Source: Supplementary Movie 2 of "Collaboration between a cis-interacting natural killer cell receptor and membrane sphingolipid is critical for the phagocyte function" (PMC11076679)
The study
The authors examine Ly49Q, a receptor of the natural killer cell receptor family that is found on macrophages, neutrophils and plasmacytoid dendritic cells. They ask what it does in mouse macrophages, including during the uptake of antibody-coated particles.

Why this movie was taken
It shows peritoneal macrophages from Klra17-/- mice, which lack Ly49Q, stimulated with the phorbol ester PMA. PMA is used to mimic activation of protein kinase C downstream of Fc gamma receptors. A companion movie shows Klra17+/+ cells under the same stimulation. The cells were cultured overnight in a glass-bottom dish and filmed by phase contrast with a 60x objective. It is a single greyscale panel with no fluorescent marker; 60 frames, 350 by 350 pixels. The frame interval, total duration, scale, PMA dose and the moment of PMA addition relative to the first frame are not given here, and no clock or scale bar is visible in the first and last frames.

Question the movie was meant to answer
How do the shape, outline and surface membrane of macrophages without Ly49Q behave over time under PMA stimulation?

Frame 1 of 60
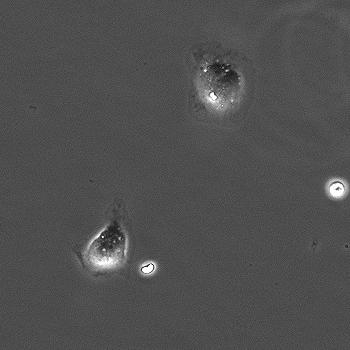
Two peritoneal macrophages lacking Ly49Q sit well apart on the glass, each probably held down by integrin adhesions and shaped by the balance between actin pushing the membrane outward and myosin pulling it in. Macrophages normally keep thin actin-rich lamellae and ruffles at their margins, which they use to spread, crawl, drink fluid and wrap antibody-coated particles. PMA mimics diacylglycerol and so activates protein kinase C directly, bypassing the Fc gamma receptors; in bone marrow macrophages it induces macropinocytosis, which PKC inhibition blocks [PMC4310286]. Ly49Q is classed as an inhibitory Ly49 receptor of myeloid cells [PMC3627126], and such receptors generally act through ITIM motifs that recruit SHP phosphatases. The movie therefore asks how the cell edge behaves when PKC is driven without this receptor.

At this point both cells are attached but only modestly spread. The upper one is a broad oval with a faint, thin skirt around its thick, granular body. The lower one is polarised into a teardrop, its body narrowing into a thin extension, with a small spike at its flank. Refractile granules inside are probably vesicles or lipid droplets. The two small, round, highly refractile bodies are probably unspread or dying cells. Whether PMA is already acting cannot be judged from one frame.

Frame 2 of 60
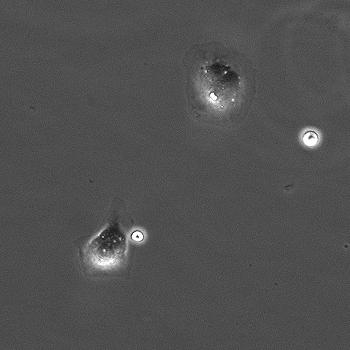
Both macrophages are rebuilding their margins while their bodies stay anchored: the granules hold nearly the same positions, so this is remodelling of the edge rather than migration. The upper cell's ragged, patchy skirt has become a smoother, broader thin lamella that runs most of the way round the body. The lower cell has lost its flank spike and now carries a faint rounded lamella around its broad base, although its narrow extension persists. Branched actin growing outward along much of the edge, with new adhesions beneath it, would produce this change. It fits early PKC-driven spreading, but with the time of PMA addition unknown, spontaneous lamellar activity remains possible.

The two refractile round bodies have both shifted in roughly the same direction, so they are probably loose and carried by moving medium, perhaps disturbed by adding the drug. One now lies beside the lower macrophage, but nothing yet shows the macrophage binding or engulfing it.

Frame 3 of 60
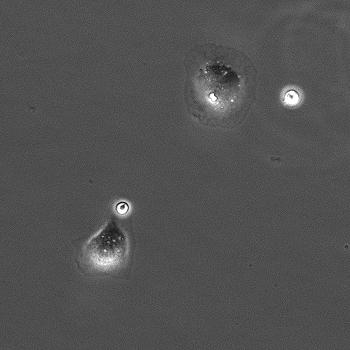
Both macrophages hold their spread state and are consolidating the thin margin rather than gaining much ground. The upper cell's lamella reaches about as far as before, but its rim is now a continuous, gently scalloped line around nearly the whole body. Such a rim would fit actin-driven edge folding or slight thickening in many small sectors at once, with no dominant front, although a small focus change could also sharpen it. In the lower cell, the lamella around the broad base and one flank looks more angular, with corners probably held by adhesions and slack edges between them. Its teardrop body and granules barely move, so it keeps its polarity without crawling.

The round body beside the lower macrophage has slid past to its narrow tip, while the other round body and a loose fragment moved the same way. This supports passive drift, and means the macrophage had not firmly captured it.

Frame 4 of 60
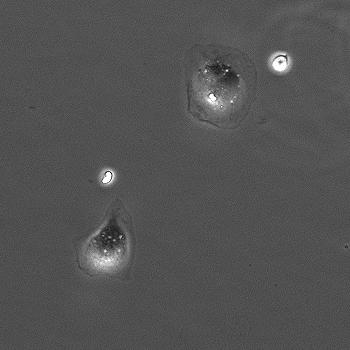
The upper macrophage is now treating its margin unevenly. Along one side and the adjoining base, the rim has condensed into dark, nearly straight segments, while the rest of the lamella stays thin and faint. Darker phase contrast means more material in the light path, so the membrane there is probably folding up into a small ruffle, or actin is bundling along the edge. The outline has hardly advanced and the granules hold their places. This makes local edge thickening more likely than a focus change, which should have sharpened the whole rim.

The lower macrophage shows a thin pointed lamella around its narrow end, continuous with the sheet along its flank. The tip can therefore support protrusion and is not simply a retracting tail, although the round body's halo hid this region before, so some of the sheet may not be new. Both round bodies have drifted on, and the lower cell's has separated from the tip without being engulfed.

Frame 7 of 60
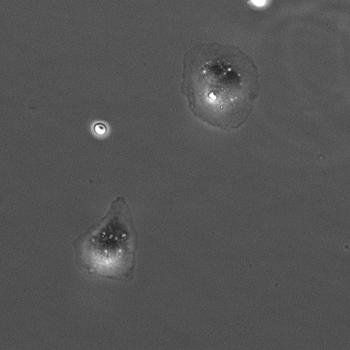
Both macrophages are flattening, moving material from their thick bodies into the thin margin while staying anchored. In the lower cell, the bright halo hugging the flanks has faded and the sharp dark neck has merged into a broader sheet. This suggests a gentler slope from body to edge, although a slight focus change may contribute, since several granules now look ring-like. Its narrow end has become a blunter lamella with a dark rim, probably a small fold or bundled actin, which strengthens the view that this end can protrude.

The upper cell's outline has crept out slightly on both flanks. Its dark edge segments lasted a few frames and then softened into a thinner, more even rim, while a small dark fold appeared on the opposite flank and persisted. Edge thickening is therefore local and short-lived, as expected if actin assembly shifts between sectors. PKC-driven spreading would fit, but this movie alone cannot show whether losing Ly49Q matters. Neither drifting round body was engulfed.

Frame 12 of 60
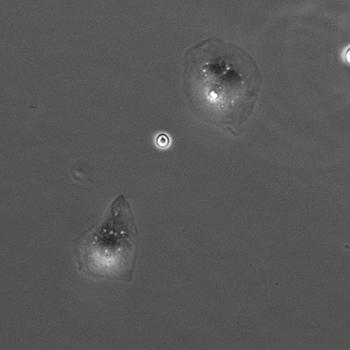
Both macrophages are shifting from smooth spreading to local ruffling, in which the thin edge pushes out and folds back over the cell. The lower cell first darkens and scallops the rim around its broad base in frames 8 to 10, and that rim pales again by frame 12. Its blunt lamella at the narrow end then curls into a small loop, and within a frame the tip is dark and pointed, with a tiny bright-centred body just behind it. Actin-driven folding that closes over fluid would give this sequence, so the body is possibly a new macropinosome. A collapsed fold would look similar, and only its persistence or inward movement could decide.

The upper cell advances at one end behind a nearly straight dark rim, and pushes out a jagged flap at the opposite end late in the interval, while its footprint grows by about 5%. The fold on its flank has lengthened into creases lying inside the margin, as expected of membrane lifted off the glass. Granules in both cells barely move, so protrusion in several sectors is not yet producing migration. PKC activation could drive this, and these cells can ruffle without Ly49Q.

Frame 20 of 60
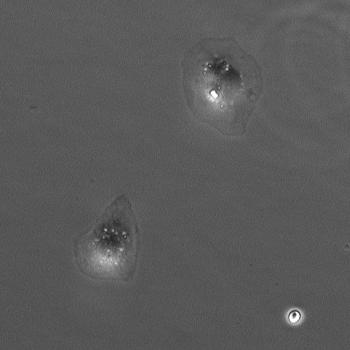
Both macrophages move from local folding back to flat spreading, but two folds leave small bright bodies behind, as if they had closed over fluid. In the lower cell, the bright-centred body behind the tip shifts toward the granules by frame 13, shrinks at frame 14 and is gone by frame 15. In the upper cell, the end opposite the flap becomes ragged and notched. By frame 16 a round bright body sits at the base of the notch; it brightens and edges toward the granules until frame 19, fades at frame 20, and the margin above it smooths. In other macrophages, ruffles close into vesicles that move toward the cell centre [PMC4310286], so both are probably small, short-lived macropinosomes. Without a fluid marker, collapsing folds cannot be excluded.

The upper cell's jagged flap fills out into a broad rounded sheet, and its flank creases fade to one small dark spot, probably leftover folded membrane. Its outline is now gently polygonal, as expected if adhesions hold the corners while actin pushes between them; its footprint has grown by about 8%. In the lower cell, the dark pointed tip pales and widens, and the concave flank above its base partly fills in, softening the teardrop. The granules remain nearly in place, so neither cell is migrating.

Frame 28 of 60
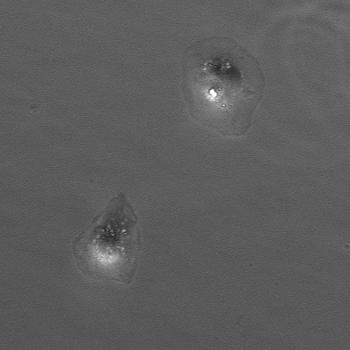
The two macrophages now differ: the upper cell keeps spreading smoothly but more slowly, while the lower cell is ruffling again. The upper cell's footprint grows by about 5%, less than over the previous eight frames, and most of its outline becomes rounder. Where the flank meets the former flap, now a basal lobe, a shallow concavity remains and becomes clear. An adhesion or local tension probably restrains the membrane there. Its persistent dark spot has drawn out into a short crease reaching toward the margin, probably residual folded membrane or an actin bundle under tension.

The lower cell sharpens and darkens its tip again, and late in the interval a dark-edged, angular flap appears on the flank just behind it. The sheet around its broad base widens slightly, with one corner drawn to a point, as if adhesion holds it. This return of folding shows that flat spreading was a pause, not an endpoint. Focus varies slightly, but cannot create the new flap. The granules shuffle locally without net travel, so the cell remodels without migrating. The remaining round body has drifted away, and a small particle passed near the tip without being captured.

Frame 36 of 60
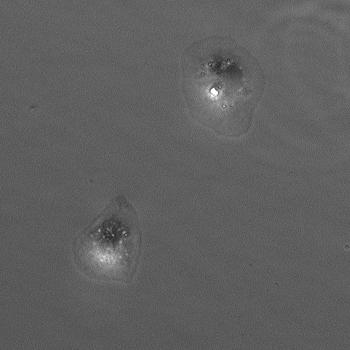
Both macrophages have settled back into flat, smooth margins, and the lower cell's second bout of ruffling was brief. Its angular flap behind the tip was gone by the next frame, and that flank then bowed out into one continuous curve, as expected when a fold collapses or spreads back onto the glass. Over the rest of the interval the region between tip and granules paled, leaving a compact granular body behind a thin sheet. The narrow end has therefore probably flattened into lamella as thicker cytoplasm settled toward the centre. Its tip stays dark but becomes blunter, and the drawn-out basal corner softens, perhaps as adhesion or tension there relaxes.

The upper cell holds its outline almost exactly, supporting a spreading plateau. Its flank crease shortens late on into small spots closer to the body, so it was probably transient folded membrane rather than a lasting actin cable. Slightly softer focus may exaggerate the paling. Neither cell migrates.

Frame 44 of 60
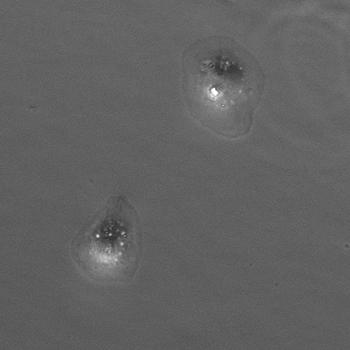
Both macrophages nearly keep their spread area while redistributing the margin, so the plateau is a balance of local gain and loss rather than a frozen edge. In the lower cell, the lamella creeps outward slightly at one side of the broad base and the basal corner rounds off, as if an adhesion has let go. The adjoining flank toward the tip seems to draw inward late in the interval, and a darker neck rejoins tip and granules. Local contraction or weaker adhesion there would restore the teardrop, so the earlier flattening of the narrow end was at least partly reversible.

The upper cell keeps its shallow concavity where the flank meets the basal lobe, while its footprint stays constant. The rim beside it becomes darker and the lobe more distinctly rounded. A lasting adhesion or tension point that holds this stretch back would explain why the edge stays indented while neighbouring stretches keep their reach.

Several granules in the lower cell become brighter and more discrete, but vesicle movement through the focal plane or a focus change could do this, so it is not evidence of new uptake. Neither cell migrates.

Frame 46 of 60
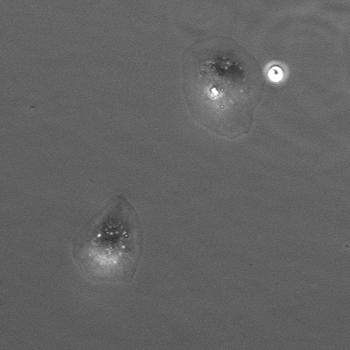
Both macrophages make small, quick edge changes on an almost unchanged footprint, which supports a plateau maintained by continual local turnover. In the upper cell, the concavity above the basal lobe persists, but the lobe's rounded rim becomes straighter and more angular. Membrane stretched between adhesions would look like this, so tension along the lobe has probably shifted while the indented point stays held.

In the lower cell, the flank that had drawn inward straightens, the tip narrows to a point, and a basal corner reappears. Tension between anchored points, probably with some renewed protrusion, would give this taut outline. If an adhesion was lost at that corner earlier, grip there has been restored or replaced; shifting tension on a lasting adhesion is also possible. The granules stay nearly in place, so neither cell migrates.

A round refractile body arrives and moves rapidly alongside the upper cell, probably drifting. Its halo hides whether it touches the margin, and no cup or engulfment is visible.

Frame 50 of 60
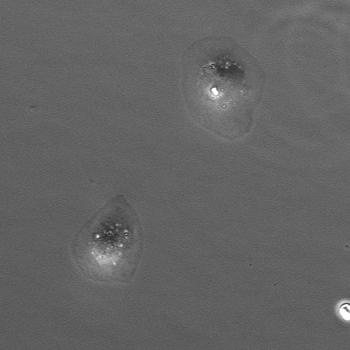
Both macrophages remain on the spreading plateau, with small outward adjustments of the margin and no new ruffling. In the upper cell, the angular basal lobe gradually rounds and edges out slightly, while the concavity where it meets the flank persists and becomes slightly deeper. A lasting adhesion or local tension there probably restrains the membrane while actin pushes on either side.

In the lower cell, the taut flank bows into a smoother curve and the dark neck pales, leaving a more compact granular body behind a thin tip. Lower tension with slight re-spreading would explain this, and it repeats the earlier reversible flattening. One basal corner persists, and granules only shuffle locally.

The round refractile body moves steadily away, leaving the upper cell's flank intact, with no cup or visible tether. This supports drift past the macrophage rather than stable capture.

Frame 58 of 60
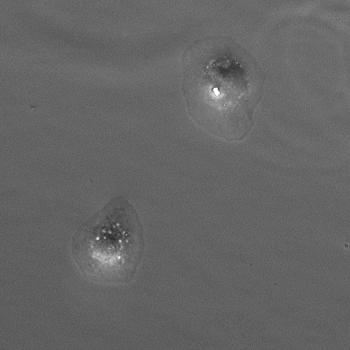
Both macrophages keep turning over their margins without gaining much area, and local retraction shows at flank sites that were already indented or had yielded before. In the lower cell, the flank between tip and broad base draws into a concavity late in the interval, while the tip broadens into a blunter lamella and the basal corner rounds. Myosin-driven tension or weakened adhesion along that flank, with protrusion continuing at the tip, would explain this mix.

In the upper cell, the lasting concavity above the basal lobe deepens into a sharper notch with a short dark crease, probably a small membrane fold. Its fixed place supports a persistent adhesion or tension point there. The opposite margin barely moves.

The granules rearrange within both bodies, and a ring-like vesicle near the upper cell's base is no longer distinct; movement or focus could explain its loss. Neither cell migrates. Without Ly49Q, then, these cells can still hold a spread, locally changing edge, but comparison with Klra17+/+ cells is needed to judge the receptor's effect.

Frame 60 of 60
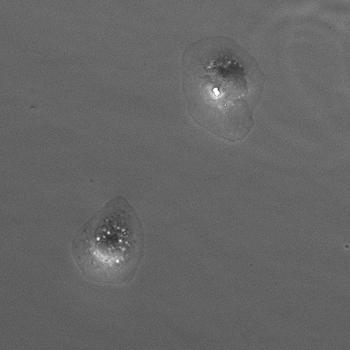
Both macrophages end the movie still adjusting their edges on a stable spread footprint. In the lower cell, the flank concavity largely fills within two frames, leaving a nearly straight side with a slight shoulder below the tip. Renewed protrusion or relaxed tension between adhesions would explain this, and such a quick reversal argues against sustained retraction. Its granules look more discrete and reach a little closer to the tip, through local vesicle movement or a slight focus change.

In the upper cell, the notch above the basal lobe becomes shallower, but a faint curved line now runs from it toward the body, probably a membrane fold or an overlapping edge. The rest of the margin holds.

Across the movie, these Ly49Q-deficient cells spread gradually, fastest in the lower cell's first frames and continuing into the middle third, ruffle in brief, small bouts, then remodel locally without migrating or visibly engulfing a particle. Whether PMA drove this, or Ly49Q loss altered it, requires the untreated state and comparison with Klra17+/+ cells.

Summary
These Ly49Q-deficient macrophages shape their edge by balancing actin-driven protrusion, adhesion to the glass and contractile tension; PMA probably shifts this balance through PKC. None of these molecules is labelled, so their roles here are inferred. The frame interval is unknown, so times are frame numbers.

In frame 1 both cells are anchored and modestly spread. They then flatten gradually: the upper cell's footprint grows by more than a third and the lower cell's by more than half. Half of the gain is reached near frame 15 in the upper cell and frame 7 in the lower, and about nine-tenths near frames 31 and 39. Ruffling is brief and local: a dark rim in the upper cell at frames 4 to 6, folds in both cells around frames 8 to 16, and one flap in the lower cell at frame 28. Two folds leave a small bright body that moves slightly inward and vanishes within a few frames. From frame 36 to frame 60 the margins hold their reach while small concavities and corners change. Granules rearrange, but neither cell migrates or visibly engulfs a particle.

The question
Under PMA, macrophages without Ly49Q spread gradually, fold their edge in short, small bouts in the first half (frames 4 to 16 and 28), and then keep a thin, mostly smooth margin that is still locally remodelled (frames 36 to 60). The upper cell stays broadly oval and gains a basal lobe; the lower keeps a softened teardrop.

In the companion movie, two Klra17+/+ cells throw up broader, darker, curling ruffles at several sites, most strongly around frames 9 to 25 and at one cell's end until about frame 40. One also forms a large bright vacuole beneath a ruffle. Its authors describe active ruffling in these cells. The knockout cells here are quieter at the edge, so the pair fits weaker PKC-driven ruffling without Ly49Q, while spreading itself remains possible. With two cells of each genotype, different starting shapes and no marked PMA addition, this is suggestive rather than proof. Phase contrast also cannot firmly separate folds from thickened edges or actin bundles.

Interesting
First, the upper cell keeps a concavity between flank and basal lobe from about frame 20 to the end; it deepens up to frame 58, and a curved line joins it at frame 60. A lasting adhesion or tension point could restrain the membrane there. The persistence is clear, the cause uncertain; paxillin and F-actin imaging, with myosin inhibition, would test it.

Second, a curled fold at the lower cell's tip (frames 11 to 14) and a notch in the upper cell's margin (frames 16 to 20) each give a small bright body that edges inward and fades. These are probably macropinosomes, which suggests that ruffles can still close without Ly49Q, but on a smaller scale than the vacuole in the Klra17+/+ cell. Fluorescent dextran uptake with faster imaging in both genotypes would decide.

Third, spreading outlasts ruffling: the upper cell gains most of its area after frame 7, much of it behind a smooth rim. Losing Ly49Q might spare protrusion along the glass while weakening upward folding, or these cells may simply ruffle less. Vehicle and PKC-inhibitor controls in many cells of both genotypes, with edge speed and ruffle area measured separately, would separate these.

